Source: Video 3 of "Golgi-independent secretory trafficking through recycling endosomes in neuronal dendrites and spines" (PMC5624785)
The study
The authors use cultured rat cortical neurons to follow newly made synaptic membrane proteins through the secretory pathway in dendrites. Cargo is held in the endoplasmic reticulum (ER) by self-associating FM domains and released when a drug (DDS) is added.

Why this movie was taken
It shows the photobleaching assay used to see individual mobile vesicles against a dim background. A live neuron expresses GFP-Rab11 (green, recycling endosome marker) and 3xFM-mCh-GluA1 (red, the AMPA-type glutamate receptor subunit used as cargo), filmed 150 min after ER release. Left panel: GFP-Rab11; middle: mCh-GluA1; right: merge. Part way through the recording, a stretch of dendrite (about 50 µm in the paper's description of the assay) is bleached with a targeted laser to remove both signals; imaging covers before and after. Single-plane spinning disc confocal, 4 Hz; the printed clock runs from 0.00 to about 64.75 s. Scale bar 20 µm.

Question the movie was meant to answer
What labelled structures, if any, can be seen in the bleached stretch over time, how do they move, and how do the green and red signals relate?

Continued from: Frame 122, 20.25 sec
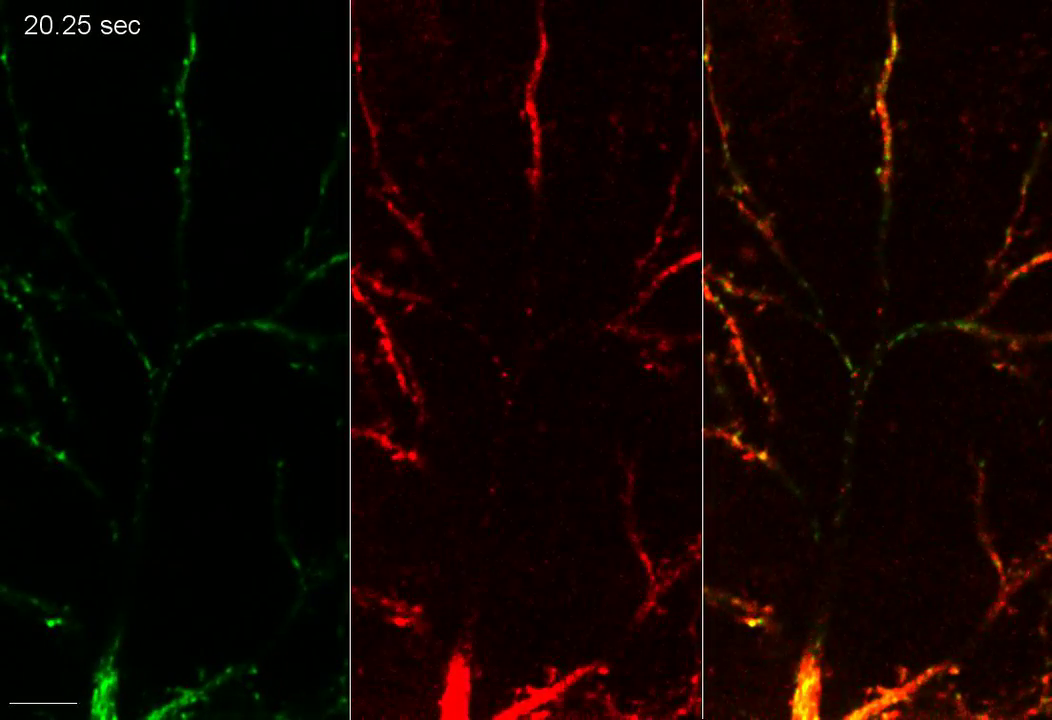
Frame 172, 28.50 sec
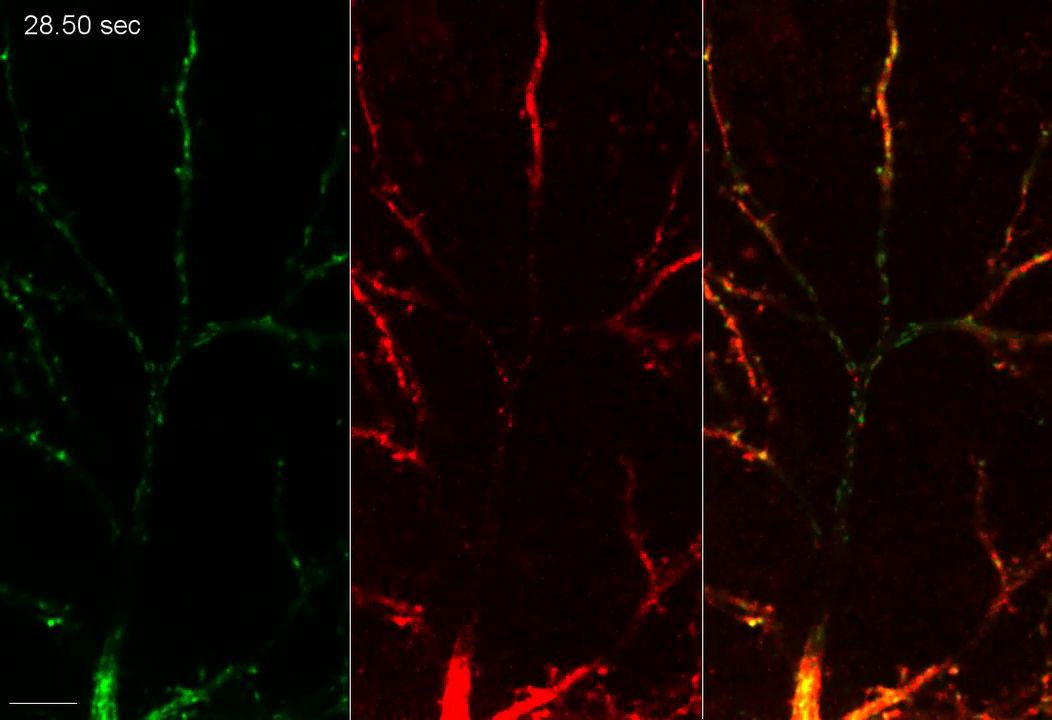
GluA1 carriers keep crossing the bleached dendrite, and one changes branches. The central-branch carrier reaches the fork region by about 22 s, turns into the right branch and moves outward steadily until it merges with unbleached receptor near 27.5 s, about 24 µm at 4.4 µm/s by the printed bar. It carries no visible Rab11. Another spot stays nearly fixed at the fork from about 22 s onward, a long pause, while a trunk carrier climbs to just below the fork by 26.5 s. Motors on mixed-polarity microtubules would allow both this routing and these stops.

Other cargo moves with Rab11: in the left branch a GluA1 spot and a Rab11 structure approach the fork together from about 23 to 27.5 s. Recycling endosomes therefore probably carry part of the mobile receptor.

Rab11 now lines the central branch too, led by a bright structure that descends it throughout this interval. Stationary Rab11 spots often mark where a mover has just stopped, so many are probably arrivals and not bleached residents relit by exchange. The short parallel rods near the fork are probably tubular endosomes.

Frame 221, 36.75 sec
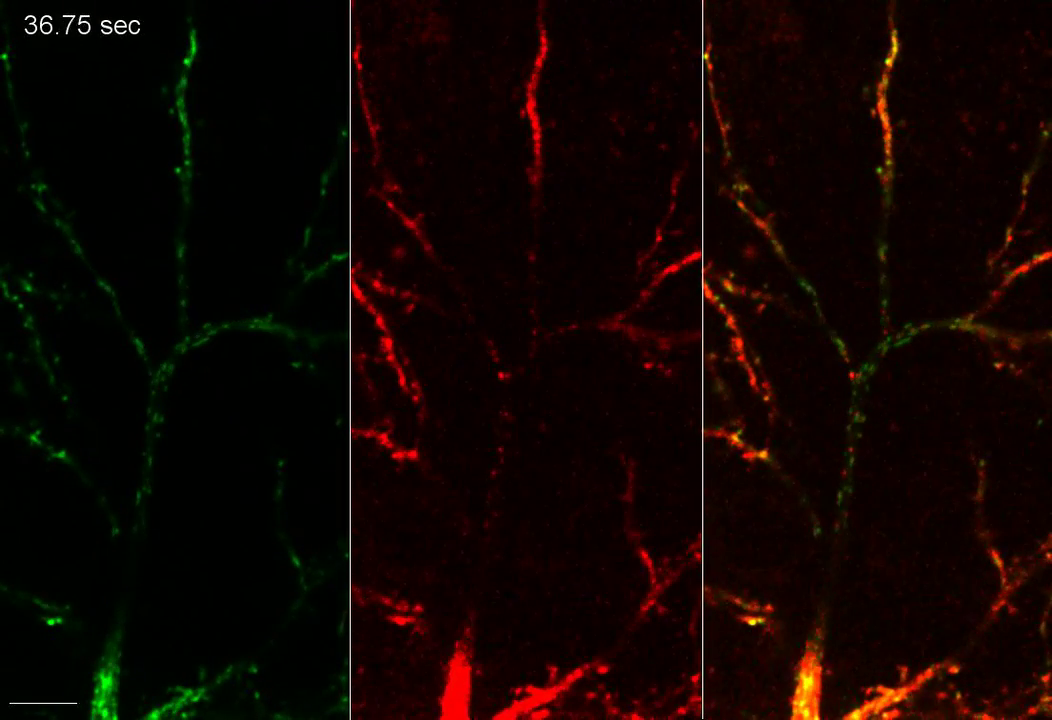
GluA1 carriers are accumulating in the bleached dendrite, with arrivals and pauses outpacing departures: detectable spots rise from roughly 25 to just over 30, and a loose string now runs down the upper and middle trunk. The main unbleached edges advance little, so this return is mainly vesicular, not lateral diffusion of surface receptor.

Some of this traffic clearly pairs with Rab11. In the trunk, a GluA1 spot and a Rab11 spot climb together from about 29.5 s and reach a stationary Rab11 cluster near 32 s, and a carrier entering from the right branch after about 33 s keeps matched Rab11. Others do not pair: a bright carrier descends the left branch from about 32.5 s and reaches the fork by 36.75 s, at about 4.5 µm/s by the printed bar, with little Rab11. New receptor thus moves both in recycling endosomes and in Rab11-poor carriers.

All three daughter branches exchange cargo through the fork. Rab11 rods line the right branch and upper trunk more densely. The segment above the trunk base stays dim, as before the bleach.

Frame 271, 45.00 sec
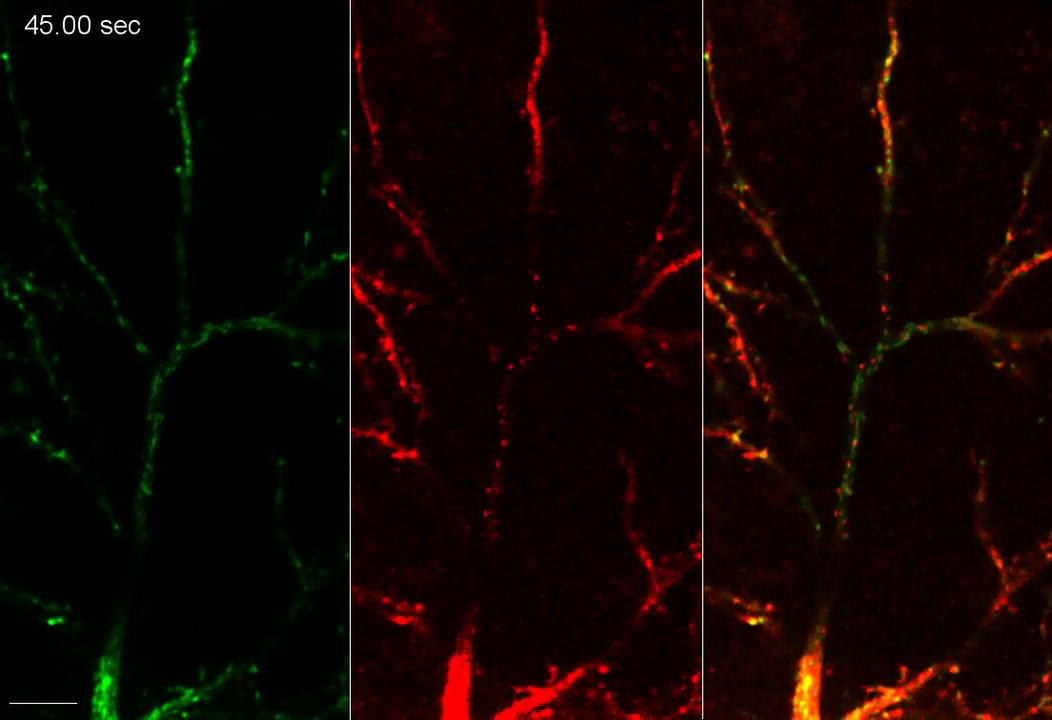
GluA1 carriers continue to load the bleached dendrite faster than they leave it, lengthening the dotted string in the trunk and the row along the right branch. The carrier that came down the left branch does not stay at the fork: it leaves at about 37.5 s and runs into the lower central branch, where it stops near 44 s after some 25 µm at about 4 µm/s by the printed bar. A receptor carrier can thus pass from one daughter branch to another.

In the lower mid-trunk, a small GluA1 cluster forms near 40 s and separates by about 43.5 s. It is best read as carriers slowing and passing one another, since some continue toward the fork and others toward the trunk base. Rab11 structures gather and disperse in the same place, and elsewhere in the trunk and central branch several GluA1 runs keep Rab11 alongside for seconds. Rab11-poor carriers persist, and crowding makes single pairs less certain than earlier.

The receptor's bleach edges still barely advance. The trunk string ends where the dim segment begins, as expected if the shaft leaves the focal plane there.

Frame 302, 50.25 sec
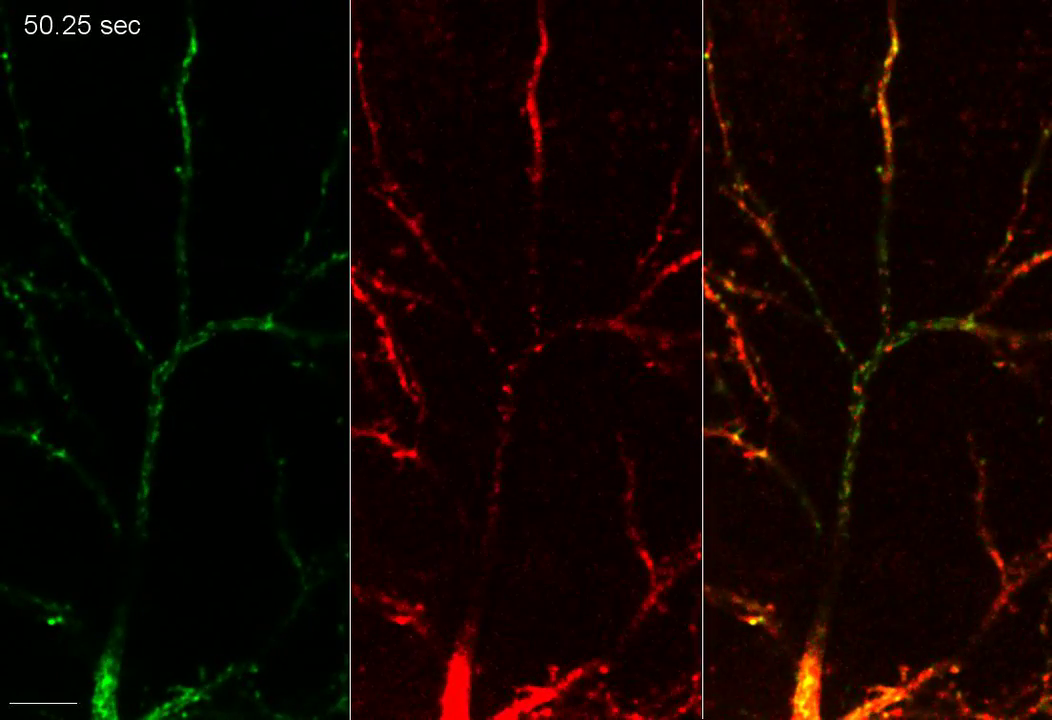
GluA1 carriers are now redistributing within the bleached dendrite more than they are adding to it. Two bright carriers climb from the middle and lower trunk to just below the fork, each covering more than 25 µm at 4 to 6 µm/s by the printed bar. Their departure is why the lower trunk string looks fainter while spots gather below the fork; one stalls there briefly near 49 s. The carrier that had stopped in the central branch reverses, returns to the junction by about 49 s, then turns into the start of the right branch. Such pauses and reversals are expected if opposing motors compete on one vesicle. Total GluA1 in the zone rises little after about 48 s, so departures have probably begun to match arrivals.

Rab11 keeps its dense rods in the trunk and right branch, where they resolve into parallel strands. A Rab11 structure moves with the carrier that returns from the central branch, so this cargo is probably in or attached to a recycling endosome, although crowding makes single pairings less secure.

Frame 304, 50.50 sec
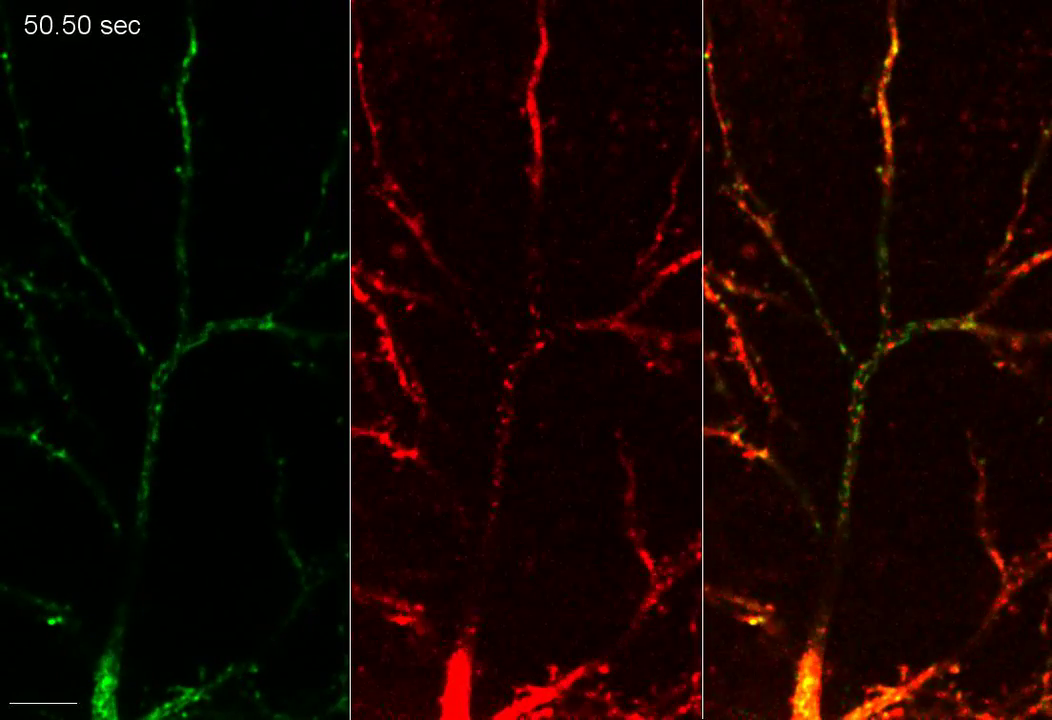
The GluA1 carriers have not visibly rearranged in this quarter second; even one running at 4 to 5 µm/s by the printed bar would advance only about 1 µm. The bright spots just below the fork and at the start of the right branch stay within such a step. At least two had been travelling in the preceding seconds, so they may be in transit and not paused.

GluA1 spots and background grain brighten at once along the trunk, in the left branch and in unbleached dendrites outside the zone, so this is a rendering change, not a burst of arrivals. It does show that the lower trunk still holds a string of dim spots after its brightest carriers moved up, so that stretch was not emptied.

Below the fork, a blurred patch of receptor now resolves into several spots spread across the shaft's width, probably separate carriers on parallel microtubule tracks. They lie among the unchanged Rab11 strands, some beside and some over them; one short step says nothing about whether they travel together.

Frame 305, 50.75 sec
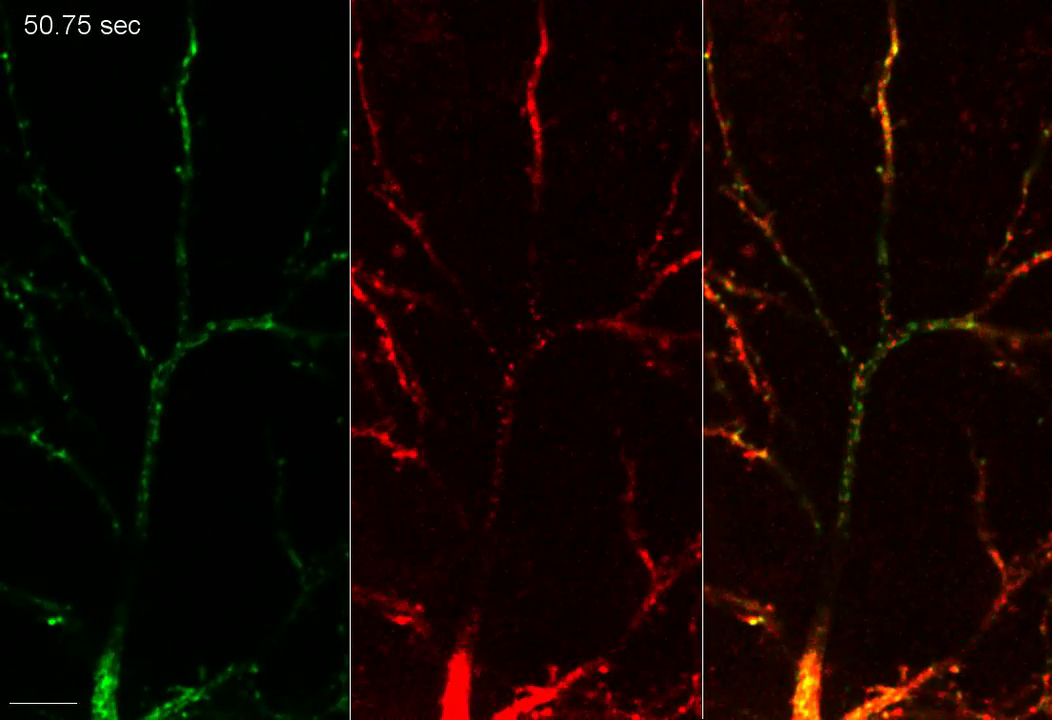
The GluA1 carriers in the bleached dendrite mostly stay within one small step of their previous places over this quarter second. The spots just below the fork, at the start of the right branch, in the lower central branch and near the fork in the left branch can each be matched, within the roughly 1 µm that a fast carrier would cover. So short a step cannot separate paused carriers from running ones, and those just below the fork and in the right branch had been advancing, so some are probably still in transit.

GluA1 dims along the whole trunk string and in unbleached dendrites outside the zone at once, reversing the previous brightening. This is again a rendering change, not carriers leaving or receptor being lost. Because the brighter spots survive both changes in the same places, they are probably real membrane structures and not noise.

The Rab11 strands in the trunk and right branch do not visibly change.

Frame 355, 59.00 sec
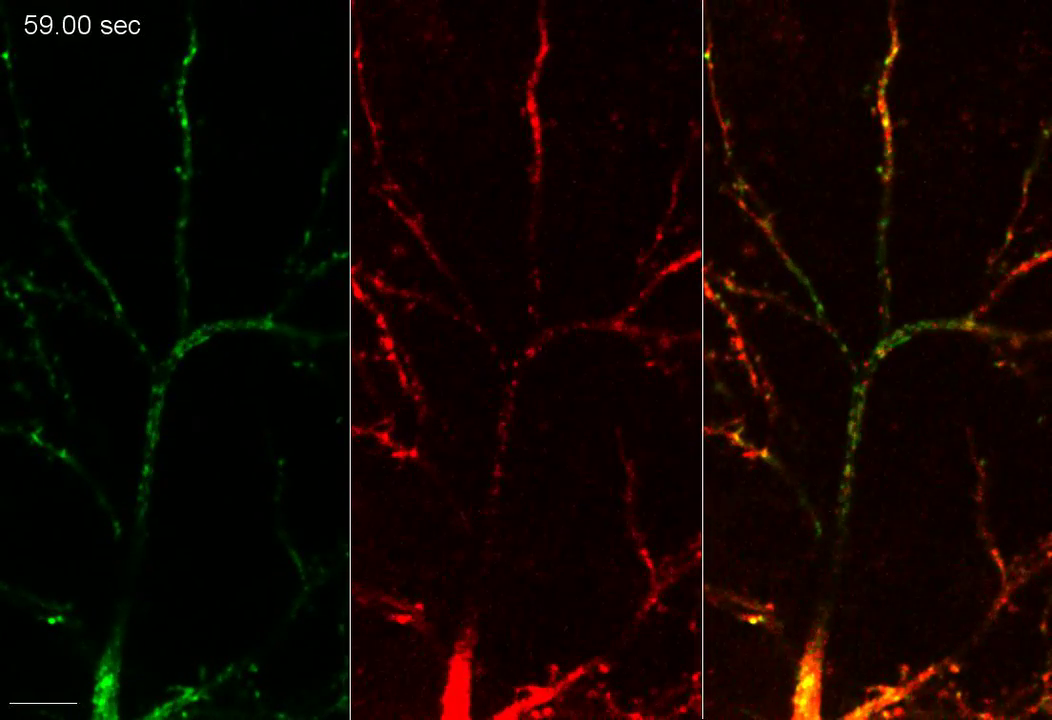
GluA1 carriers pass through the fork in several directions. One of the trunk carriers reaches the fork at about 51 s and runs outward along the left branch, covering over 30 µm at about 6 µm/s by the printed bar before it nears unbleached receptor around 56 to 57 s. The dotted trail in that branch and its joining twig therefore marks traffic leaving as well as entering. The carrier that turned into the right branch moves outward until it merges with unbleached receptor near 57 s. Its exit, with smaller spots left along the shaft, explains why a few bright spots there give way to a fainter chain.

These two runs differ in content: Rab11 signal keeps pace with the right-branch carrier, while the left-branch one shows little. A spot climbing the lower trunk from about 53.5 to 57.5 s also moves with Rab11.

Faint GluA1 extends over 10 µm beyond the central branch's bleach edge by the printed bar, probably too far for surface diffusion, so dim carriers or receptor still in the ER are likelier. Rab11 thickens into an elongated strand in the left branch.

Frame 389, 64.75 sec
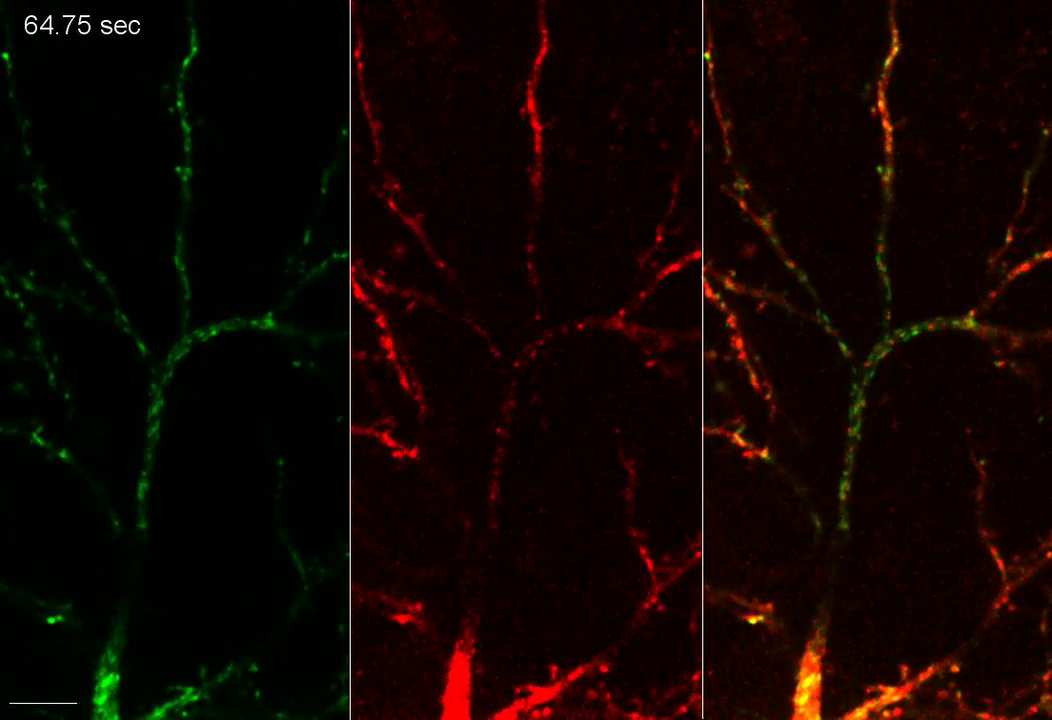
GluA1 carriers still occupy the bleached dendrite a minute after the bleach, but over these last 6 seconds they shift locally without clearly building up: both spot number and total GluA1 are flat. Dotted spots persist down the trunk, along the right branch and in the lower central branch, with short runs both ways. Receptor signal stays at roughly a tenth or less of its pre-bleach level, as expected if carriers are a small mobile fraction while most receptor sits in slowly exchanging pools such as the surface membrane.

Rab11 has recovered further, to about a quarter to a third of its pre-bleach signal in the trunk and right branch. In the left branch, the elongated strand breaks into shorter puncta, so its thickening was probably passing endosomes or tubules rather than lasting accumulation.

Some GluA1 spots overlap Rab11 strands while others lie beside them. Now that the shafts are crowded, overlap alone says little; the earlier, sparser period, when spots and Rab11 structures ran together, is the better evidence that part of the new receptor travels in recycling endosomes.

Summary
Dendrites move membrane cargo in vesicles hauled by microtubule motors, while Rab11 cycles between cytosol and recycling endosomes. At 0 to 4.75 s, resident GluA1 and Rab11 filled the shafts, although some Rab11 endosomes could already be seen moving both ways in thin branches. By 5.00 s the laser had erased both labels from the trunk, fork and near branches. Rab11 structures began to run in from the left branch by 6 s and reached the fork near 14 s; single GluA1 carriers crossed the zone from about 12 s. GluA1 spots then accumulated steadily until about 48 s and levelled off. Carriers ran toward and away from the fork, paused, reversed and changed branches: one went from central to right branch (17 to 27.5 s), one from left to central and then, if tracked correctly, to the right branch (32.5 to 57 s), and one from trunk out into the left branch (45 to 57 s). At 64.75 s Rab11 had regained about a quarter to a third of its signal in the trunk and right branch, but GluA1 only about a tenth or less, so most receptor probably sits in slowly exchanging pools.

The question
Largely answered. Discrete GluA1 spots and Rab11 puncta and rods appear in the bleached dendrite and move along it in both directions, with runs, stops and reversals. Their relation is mixed. In about half of the clear GluA1 runs examined (15 of 29), Rab11 signal moved with the receptor; the same test on displaced or reversed paths gave 11 of 194. Good examples are the right branch at 12.7 to 19 s, the left branch at 16 to 20 s and the trunk at 29.5 to 32 s. Other bright GluA1 carriers had little or no visible Rab11, and many Rab11 structures had little GluA1. Many mobile carriers therefore probably hold both, though this resolution cannot exclude separate vesicles moving very close together. Run speeds of about 2 to 6 µm/s use the printed bar; published GluA1 carriers average 1.5 to 1.7 µm/s (PMC10118384), and the bleached zone is far longer than described, so the bar probably overstates distances.

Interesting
1. Rab11 refills the dendrite faster and more completely than GluA1, mostly as moving endosomes; an even, diffuse glow stays at a few percent of the pre-bleach level in the first seconds. Recycling endosomes may be a more mobile pool than most receptor. The difference is clear; some Rab11 exchange onto bleached membranes remains possible. Test: repeat with a transmembrane endosome marker such as transferrin receptor, or a Rab11 mutant that cannot exchange.

2. GluA1 carriers pause at the fork and cross between daughter branches. The fork could be a sorting point that shares receptor among branches. Moderate confidence, since runs were followed frame by frame but spots become crowded after 40 s. Test: photoactivate GluA1 in one branch, track its carriers with labelled microtubules, and compare dwell times at forks and along shafts.

3. Some of the brightest GluA1 carriers lack visible Rab11 along whole runs (central to right branch, 17 to 27.5 s; left branch, 32.5 to 37 s). They could be secretory carriers or other endosomes, or hold Rab11 too dim to detect. Moderate confidence. Test: simultaneous two-colour tracking with Rab6, Rab5 or Rab8 markers, and surface labelling to separate new from internalised receptor.

